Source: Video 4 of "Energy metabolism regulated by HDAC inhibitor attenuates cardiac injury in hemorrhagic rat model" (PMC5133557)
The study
The authors test histone deacetylase inhibitors, mainly valproic acid (VPA), in rats with severe blood loss and in hypoxic H9c2 cells, a line derived from rat heart. They ask how the drug affects energy metabolism and mitochondria, and whether the mitochondrial protein MCL-1 is involved.

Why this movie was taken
It belongs to a set of live recordings of H9c2 cells under hypoxic injury, with MCL-1 raised or silenced, or Tim50 silenced, each with and without VPA. Here the cells carry the pCMV6-AC-MCL-1 plasmid, which overexpresses MCL-1, and are treated with VPA. The single green channel (printed label W=523) shows mitochondria; the text available does not name the dye, or say when VPA was added relative to the start of filming. DeltaVision microscope, one panel, 79 frames. The printed clock runs from 0 to about 13 h, so frames are about 10 min apart. Scale bar 25 µm.

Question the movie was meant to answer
What happens over time to the mitochondria and the cells under hypoxic injury when MCL-1 is overexpressed and VPA is present?

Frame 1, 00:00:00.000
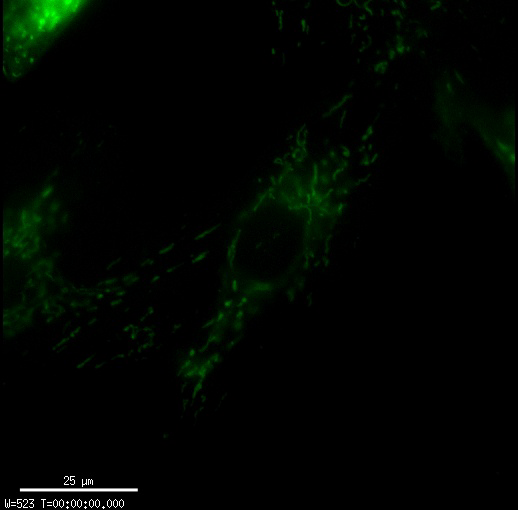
These H9c2 cells, a proliferating line from rat heart, rely on mitochondria that move along microtubules and continually fuse and divide. In other work, hypoxia starves the respiratory chain of oxygen, so membrane potential and ATP fall, Drp1-driven fission breaks up the network, and outer-membrane permeabilization can commit the cell to death. MCL-1 opposes this at two sites: on the outer membrane it restrains BAX and BAK, while a form imported into the matrix supports cristae, respiration and fusion. Tim50, silenced in companion movies, belongs to the inner-membrane import machinery. The test here is whether extra MCL-1 with VPA, an HDAC inhibitor, keeps mitochondria and cells intact.

At clock zero the central cell is spread and elongated, with mitochondria crowding around an unlabelled oval nucleus and extending into both ends. They are mostly separate short rods, with some longer threads and curled or ring-like forms, so the network is already partly divided, though not reduced to dots. The left neighbour's rods line up along its process, probably on microtubules. One corner cell is far brighter and more diffuse, perhaps because it is thicker, rounded or stressed. Because the dye is unnamed, brightness cannot yet be read as membrane potential.

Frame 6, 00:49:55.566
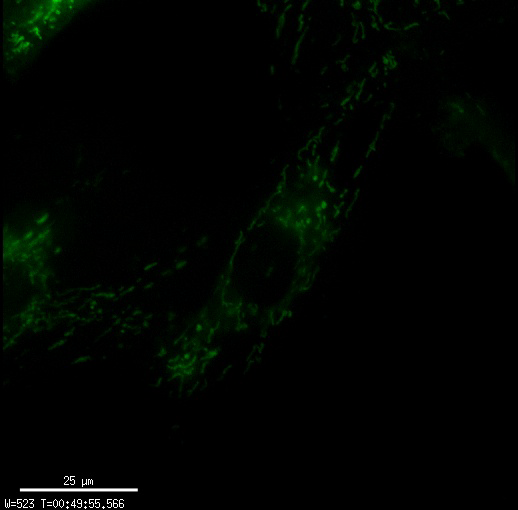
The central cell already crawls slowly away from the upper neighbour, its nucleus shifting about 5–6 µm, and keeps its mitochondria moving and remodelling, so the first 50 minutes show no sign of collapse or death. Mitochondria become strung out along the cell's long axis: by about 20 minutes a file runs up the flank of the process beyond the nucleus, and it is still there at 50 minutes. Thin threads now also border the nucleus, and the ring-like forms nearby are no longer evident. Transport along microtubules probably builds these files, with some end-to-end fusion, although at 10-minute spacing touching rods cannot be told from fused ones. Bright round bodies persist beside the nucleus from about 10 minutes; they could be short or swollen mitochondria, or rods seen end-on.

The corner cell loses almost half its brightness and its diffuse haze resolves into separate mitochondria, which weakens the earlier suggestion that it was stressed. Signal elsewhere falls only about 5%, so bleaching alone does not explain this; flattening or refocusing could, and the dimming is not evidence of lost membrane potential.

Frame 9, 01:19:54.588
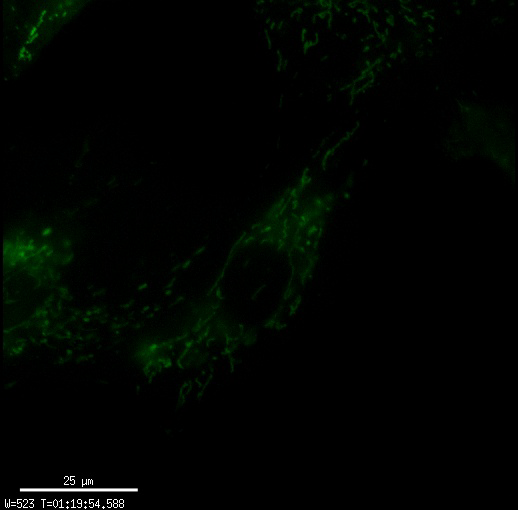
The central cell is crawling away from the cell beyond its process, drawing that process in behind it. Its nucleus shifts about 5 µm toward the opposite end, and mitochondria there spread toward the left neighbour. The flank file shortens over successive frames and is gone by 80 minutes; one long thread now lies in the narrowed process. Actomyosin contraction and release of rear adhesions probably drive this, with mitochondria carried along. Shrinkage from injury is a weaker explanation, because the cell stays elongated and its other end advances.

Long threads again flank the nucleus after the outer one looked broken at 60 minutes. Refusion or refocusing could explain this, but there is no sustained fragmentation here. In the left neighbour's process, by contrast, long aligned threads give way to shorter rods and dots. That may be fission, or threads tilting out of the focal plane, so neighbouring cells may not be responding alike.

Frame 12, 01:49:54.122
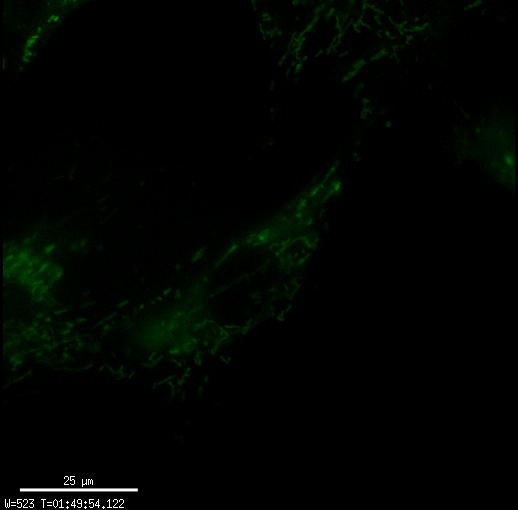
The central cell keeps crawling, its nucleus moving another 3 µm or so toward the left neighbour, and keeps redistributing intact, mobile mitochondria, so injury is still not evident. By 90 minutes several files again reach far along its process, and they remain at 100 minutes; by 110 minutes most have withdrawn, leaving scattered fragments toward the upper neighbour. The process therefore does not simply empty as it is drawn in: mitochondria re-entered first, probably along microtubules, and their later departure need not mean the process itself has withdrawn. At the opposite end a diffuse haze broadens while thin threads stay sharp along its edge. A thickened cell body with out-of-focus mitochondria would explain this; dye leaking from depolarized mitochondria is possible but less likely.

The upper neighbour's short rods become longer, apparently branched threads, consistent with fusion, though refocusing could contribute. In the left neighbour, longer rods reappear by 100 minutes, which weakens sustained fission, yet one file then becomes a row of dots. That could be local fission, or beading of a single tubule.

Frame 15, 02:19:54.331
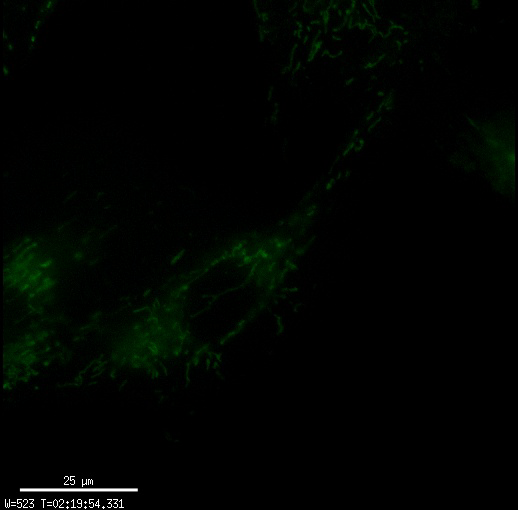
The central cell keeps crawling toward the left neighbour at the same slow pace, drawing out a slender tail that still holds mitochondria. Its nucleus moves about 4 µm that way while the broad base of the process tapers. A file of rods assembles at the far end by 120 minutes and spans most of the tail by 140, so the earlier emptying was temporary. Probably the body pulls forward while the tail stays attached and mitochondria move along its microtubules, although some distal rods could belong to an overlapping process of the upper neighbour.

At the advancing end, the haze resolves into curled, separate threads by 130 minutes, then partly returns. That favours out-of-focus mitochondria in a thick cell body over dye leaking from depolarized ones. A branched thread now crosses the nuclear region, where two thin strands lay ten minutes earlier; fusion or overlap could explain it. The left neighbour's row of dots does not persist, while aligned rods remain in its body, so sustained fission is still unsupported. The corner cell shrinks to a few mitochondria at the edge of view, so it is probably leaving the field and its fate cannot be followed.

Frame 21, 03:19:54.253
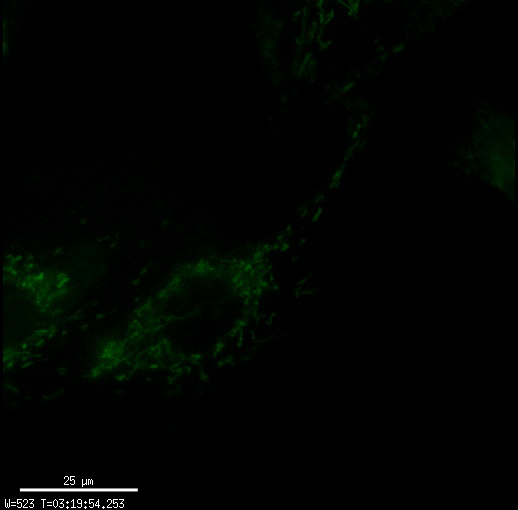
The central cell keeps crawling toward the left neighbour, its nucleus moving about 5 µm and its trailing tail still supplied with mitochondria, so active motility persists past three hours. The tail's file thins to a few rods by 160–170 minutes, refills into long threads by 190, then appears as shorter rods, continuing the earlier cycles of emptying and return. Transport along microtubules probably does this, though focus drift contributes. At the advancing end, mitochondria gather into a dense, pointed cluster by 190 minutes, possibly as that end narrows or as organelles are drawn toward the cell body.

A first hint of more lasting division appears along the nuclear side facing away from the left neighbour: a nearly continuous thread at 160 minutes gives way to beads and short rods that persist to 200. The left neighbour's aligned rods also become shorter, thicker clumps. Mild hypoxia-driven fission could explain both, as could changing cell thickness. Threads remain across the nucleus and in the upper neighbour, so fragmentation is not general, and neither cell shows collapse.

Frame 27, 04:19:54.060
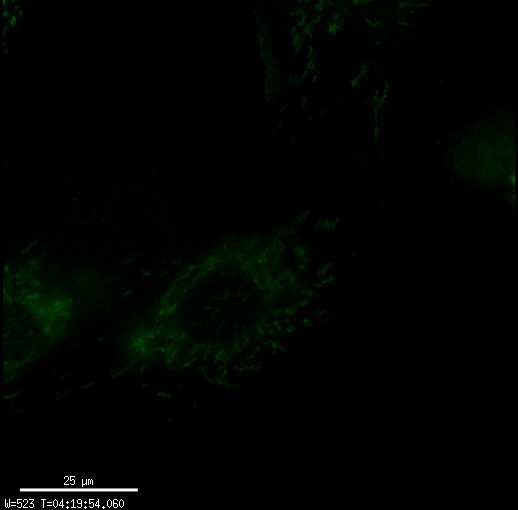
The central cell now reverses course after more than three hours of crawling toward the left neighbour: its nucleus drifts about 4 µm away from that neighbour, and the dense pointed end follows, drawing back about 6 µm. Mitochondria still fill the tail until about 220 minutes, then clear from its middle over the next half hour. By 260 minutes only a few remain near its base, and those at the far end could belong to the upper neighbour. Reattachment or new protrusion on the tail side probably reverses the pull, but without a membrane marker, tail retraction cannot be told from mitochondrial withdrawal.

At the other end, long, sometimes branched threads run from the dense end along the left neighbour's flank at 220 minutes, then separate from it as it draws back; whether they lie in a trailing process or in the neighbour is unclear.

Long threads return along the nuclear border facing the left neighbour, most continuous at 250 minutes, so fusion probably still operates. On the opposite side, short rods and curled threads persist, leaving mild local fission possible. The left neighbour's clumps show longer threads at 240–250 minutes, then blur, more likely from thickness or focus than collapse. Neither cell looks injured.

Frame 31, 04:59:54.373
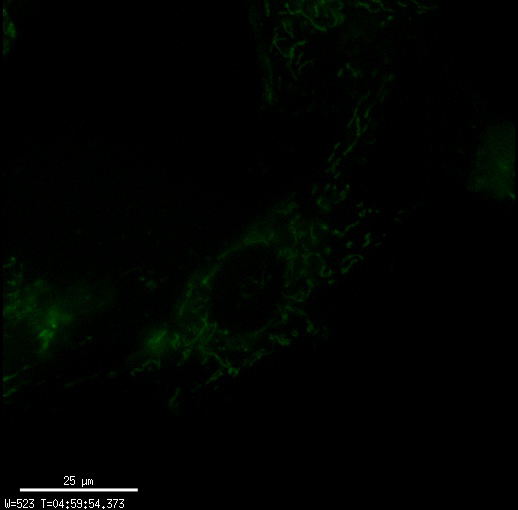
The central cell continues its reversal and now moves into its former tail: the nucleus advances about 6 µm away from the left neighbour, while the dense end behind it follows by only about 3 µm. A thin strand of mitochondria, about 20 µm long, runs from that dense end toward the left neighbour at 270–280 minutes and breaks into segments by 300, so this end is probably stretching into a trailing process, unless the strand lies in the neighbour. Mitochondria return to the former tail first, as scattered rods at 270 minutes and a nearly continuous file at 280–290. By 300 minutes they lie in parallel rows of shorter rods, with a wider fan of rods and curled forms at the base. So the earlier clearing was mitochondrial withdrawal or defocus, not loss of the tail. The fan suggests that this side is widening into a new front, with microtubule transport probably supplying it, though the membrane is unlabelled.

On the nuclear side facing away from the left neighbour, longer threads reappear at 270 and 290 minutes among the short rods, weakening the case for lasting fission there. The upper neighbour shows long, apparently branched threads again. Five hours in, neither cell shows collapse or general fragmentation; the left neighbour stays clumped and hazy, and its state is unclear.

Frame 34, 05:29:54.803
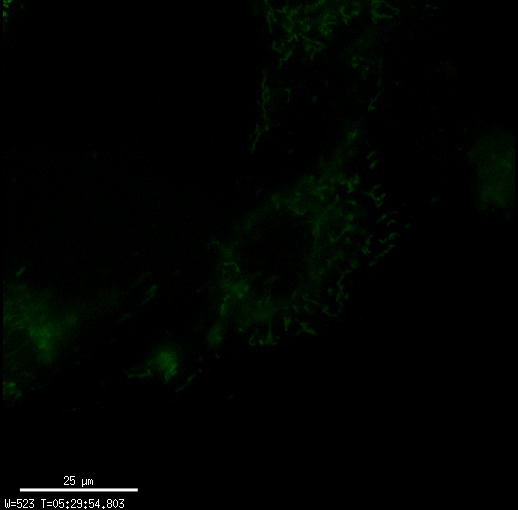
The central cell's reversal speeds up: the nucleus advances about 11 µm into the former tail, more than twice the displacement of any earlier half-hour. Mitochondria travel with it, forming a broad fringe of short rods along the front and the flank away from the left neighbour, which supports a widening leading side. The tail's file persists to 320 minutes, then mostly disappears by 330, perhaps because the advancing body absorbs it.

At the rear, the dense clump no longer follows: it stays behind and even drifts about 5 µm the other way. Rods still link it to the cell body at 320 minutes, but by 330 a gap separates it from a new tapered end. It could be the tip of a stretched, still-attached tail or part of another cell.

Short rods and commas dominate the fringe, but a long thread remains beside them, so generalized fission is unproven. The upper neighbour's mitochondria also look shorter, while a file in its process extends roughly 10 µm toward the central cell. Continued motility argues against energetic collapse.

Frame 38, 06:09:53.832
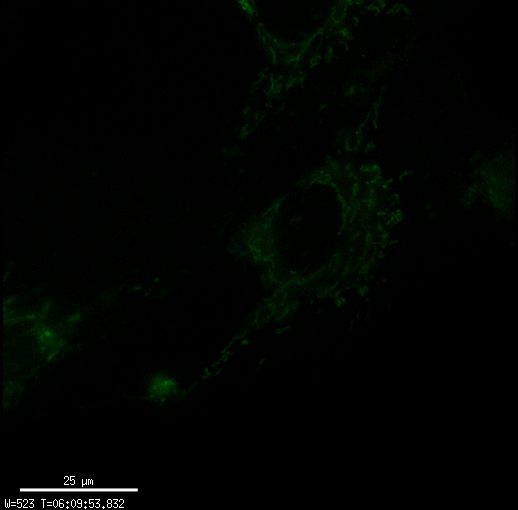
The central cell keeps moving away from the left neighbour, its nucleus advancing about 8 µm in 40 minutes, and it now trails a long, thin rear process. At 340 minutes nothing bridges the gap to the dense clump; scattered rods appear there by 350, a bundle of parallel rods beside the clump by 360, and by 370 a nearly continuous file from the cell body. This favours the clump being the tip of a stretched, still-attached tail, although it shifts another 5 µm outward and could still belong to another cell. Transport along microtubules probably refilled the tail.

Fine threads sharpen around the nucleus from 350 minutes, partly because focus improves, while short rods and curled forms persist at the leading edge. Mitochondrial shape thus differs by region, with no general fragmentation. The upper neighbour also moves: its nucleus enters view by 360 minutes, its process rods shortening while threads border the nucleus. Past six hours, both cells remain motile, with no visible collapse.

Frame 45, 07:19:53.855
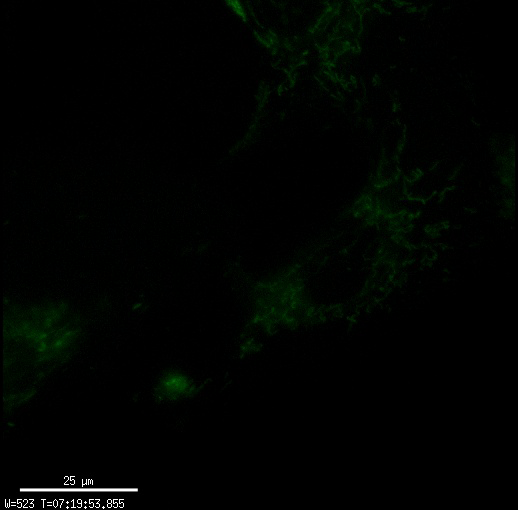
The central cell turns: after advancing along its former tail, it swings sideways, away from the upper neighbour. Its nucleus moves about 10–12 µm, mostly after 6:40, and the hazy mitochondria at the nuclear rear swing with it. Mitochondria fan about 10 µm farther out along the front, consistent with a broad new lamella.

Within that fan, the short rods and curled forms give way to longer, sometimes branched threads, clearest from 6:40. Fusion and stretching along microtubules probably both contribute, though overlap can mimic branching; either way, this argues against progressive fission.

The rear process carries a nearly continuous strand at 6:20 and two parallel strands at 6:30; these break up by 6:40 and withdraw into a tuft near the body by 7:00. The far clump moves several micrometres inward, then partly back, so whether it remains attached is unresolved. The upper neighbour also displays long, branched threads. Past seven hours, neither cell shows collapse.

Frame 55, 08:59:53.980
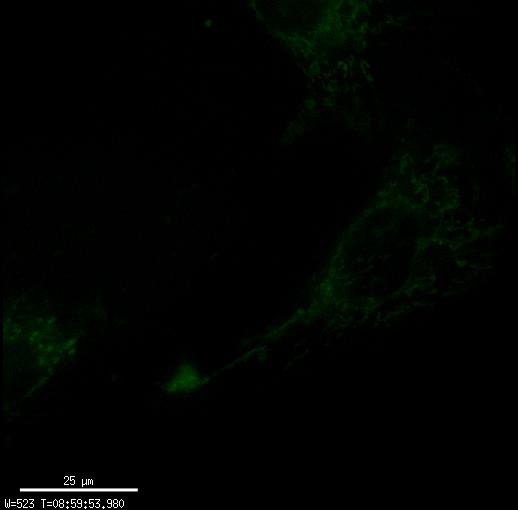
The central cell keeps moving into its broad front, more slowly than before. Its nucleus advances about 10 µm in 100 minutes, mostly after 8:10, and its hazy rear narrows into a tail. A second, dim side process about 12 µm long, standing out from that rear at 7:40, is gradually resorbed and gone by 9:00, so the trailing side is drawing in all but one attachment. Rods reach the far clump by 7:50, thin out from 8:10, and by 9:00 form a nearly continuous strand running into it. That strengthens my view that the clump is the end of an attached tail, and its 2–3 µm inward shift would fit tension along it, although contact with another cell remains possible. Mitochondria probably travel there on microtubules, stretching with the tail.

At the front, long threads persist to 8:40, then shorter rods and curled forms mix with them at 9:00, while threads still border the nucleus. The upper neighbour's branched threads also become shorter, curled pieces by 9:00; its side process shortens by about 10 µm until 8:10, then remains as a blunt stub. Mild fission could explain the shorter pieces, as could refocusing. Signal falls only about 5% overall, so bleaching is slight here.

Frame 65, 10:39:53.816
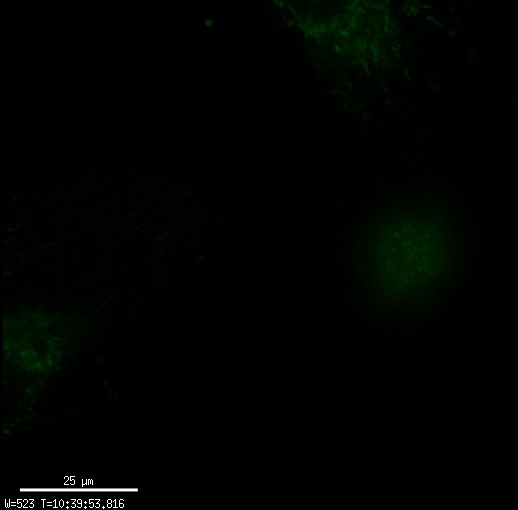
The central cell rounds up within 20 minutes, most likely to enter mitosis. It stays spread until 10:20, with curled rods and threads around a large, clear nucleus and a tail still running to the far clump. At 10:30 the body has contracted and thickened while a nucleus is still visible, and the tail has become a short, blunt process whose end lies about 20 µm inward of the clump's last position, where nothing is left. The clump therefore came in with the tail, which confirms that it was the tail's end. By 10:40 the cell is a hazy ball about 16 µm across, its mitochondria reduced to small specks and short pieces with no nuclear gap.

In other dividing cells, Cdk1 drives focal-adhesion disassembly [PMC9106588], cortical actomyosin contracts, and Cdk1 activates Drp1, fragmenting mitochondria [PMC10378656]; a similar programme would fit this order and speed. The neighbours' mitochondria remain resolved, so a general focus shift is not responsible, although the ball rises largely out of focus, which could also hide a nucleus. Detachment or death remains possible, but there is no visible blebbing, and the preceding spread shape argues against slow injury. Two daughters, or respreading, would settle it.

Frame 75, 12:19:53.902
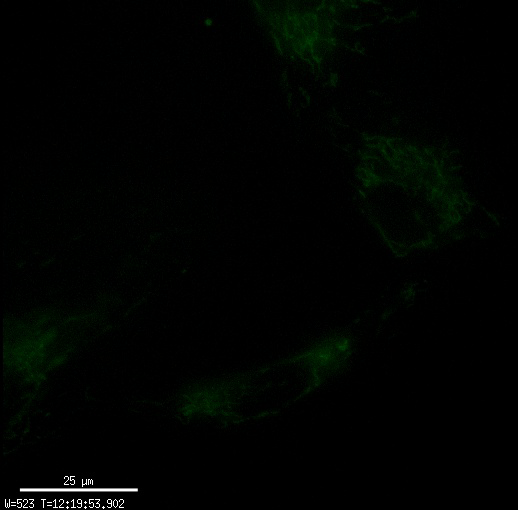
The rounded central cell has divided, which confirms mitosis over detachment or death. It is still a ball at 10:50; by 11:00 it is two hazy lobes about 16 µm apart, and by 11:10 two abutting daughters in which short threads are resolved. In other cells, an actomyosin ring splits the cytoplasm and mitochondria re-elongate from telophase [PMC10378656]; refusion would fit the threads seen here, though flattening back into focus also makes them visible.

By 11:30 both daughters are respreading around clear nuclei. The one nearer the upper neighbour flattens into a broad cell with a curled, branched network. Its sister elongates and crawls about 25 µm toward the left neighbour in 50 minutes, leaving their centres about 50 µm apart. It follows the line of the mother's tail, its tip by 11:50 lying within about 5 µm of where that tail ended. In other cells, adhesions and retraction fibres left at rounding guide daughters back into the mother's footprint [PMC7614879]; that is probably happening here, though no fibres are visible. A file of mitochondria trails from the sister toward the other daughter at 12:00 and is patchy by 12:20, probably a stretched tail or a remnant of the bridge between them.

Both daughters thus inherited mitochondria and remain motile past twelve hours, arguing against energetic failure. A cell with the same plasmid but no VPA also divides in a companion recording, so division cannot be credited to the combination.

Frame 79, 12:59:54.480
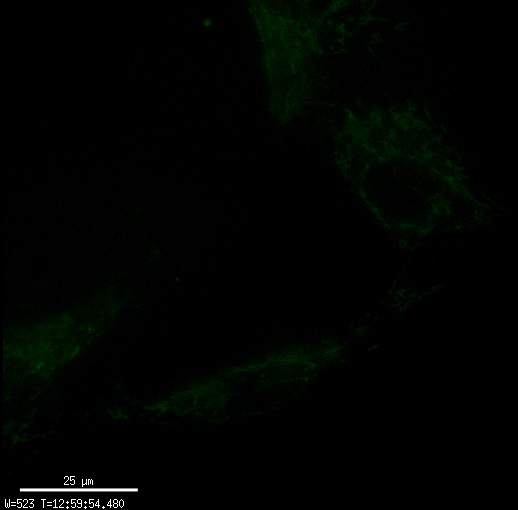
The two daughters keep separating and supplying their processes with mitochondria, so the recording ends at 13 hours with live, motile cells. The daughter near the upper neighbour moves that way: its nucleus shifts about 4 µm, its mitochondrial front about 6 µm, and curled and branched threads persist, with one ring at its rear. Its sister stretches toward the left neighbour, its leading mitochondria advancing about 7 µm as its nuclear gap narrows and blurs, probably because the body thickens.

The sister's trailing file is nearly continuous at 12:50, then patchy again by 13:00, leaving a small branched cluster in place. The cluster stays put as the other daughter moves away, which fits an attached tail, but at 13:00 a faint strand reaches from it almost to that daughter's rear tip, so a persisting bridge remains possible.

The upper neighbour's dense body pushes about 10 µm into its process as the threads there blur into haze; threads on its other side stay sharp, so thickness is more likely than depolarization.

No cell visibly collapses, and mitochondrial shape changes remain local and reversible. That fits protection by MCL-1 and VPA but does not demonstrate it. The daughters' combined signal equals the mother's just before rounding, so division shared out the dye rather than losing it; bleaching could explain the earlier dimming.

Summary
H9c2 mitochondria travel along microtubules, fuse and divide, supplying the cell with ATP; in other work, hypoxia fragments them and MCL-1 restrains BAX/BAK-driven death. Here the central cell begins spread, with mostly short rods and some threads and rings, so its network is already partly divided. It crawls toward the left neighbour until about 3:20, reverses by 4:20, and advances into its former tail, fastest at 5:00–5:30. Mitochondria repeatedly leave and refill that tail, probably by microtubule transport, and shift locally between rods and threads, with longer, sometimes branched threads at the front around 6:40–8:40. By 9:00 a strand joins the cell body to a dense clump, the tip of a new tail, which is pulled in at 10:30. At 10:40 the cell is round, its mitochondria reduced to specks, and by 11:10 it has divided. From 11:30 both daughters respread, one along the line of the mother's tail, and at 13:00 they lie far apart. The cell's signal falls by about 40% before division, perhaps from bleaching, and does not fall further across it.

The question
The movie answers partly. It describes this condition well: with MCL-1 overexpressed and VPA present, the followed cell stays motile, divides and leaves two spread daughters at 13 hours. Its mitochondria show no sustained general fragmentation; specks at 10:40 coincide with mitotic rounding, and threads return afterwards. The frames at 2:20, 5:00, 9:00 and 13:00 show this best, with division at 10:30–11:30. No visible cell clearly dies, though the left neighbour is often too hazy to judge and the corner cell leaves view. It cannot show that MCL-1 or VPA caused survival. In the companion recordings an empty-vector cell without VPA is still spread at 13 hours, and a cell with MCL-1 but no VPA divides before 3:00. With MCL-1 silenced and no VPA, one cell pulls up into a hazy mass from about 6:10 and has not respread by 9:00, which fits a need for MCL-1. Each is only a field or two of cells; confirmed hypoxia, MCL-1 level and many more cells are needed. The unnamed, fading dye cannot report membrane potential.

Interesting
Division late in the recording (10:30–11:30) suggests that energy supply and checkpoints still permitted mitosis. I am confident of the division, but not of its cause: VPA slows proliferation in other cells [PMC5746361], hypoxia may have been mild, and H9c2 cells keep proliferating when complex III is blocked [PMC9538794], so division need not mean intact respiration. Count divisions in every condition alongside an oxygen probe and a cell-cycle reporter.

Mitochondria repeatedly empty from and refill the tail, most clearly from 1:30 to 6:30. This could match ATP supply to adhesion and retraction. I am fairly confident of the changing occupancy, though focus contributes, but not of its purpose. Film faster in three dimensions with membrane, microtubule and ATP reporters, then block Miro1-dependent transport.

The daughters differ by 13:00: one is broad with a branched network, the other long and hazy with a trailing file. They may have inherited different mitochondrial loads, or the sister may take its long shape from the mother's tail track. I am unsure. Measure mitochondrial volume and membrane potential in many daughter pairs, with a midbody marker to identify the trailing strand.

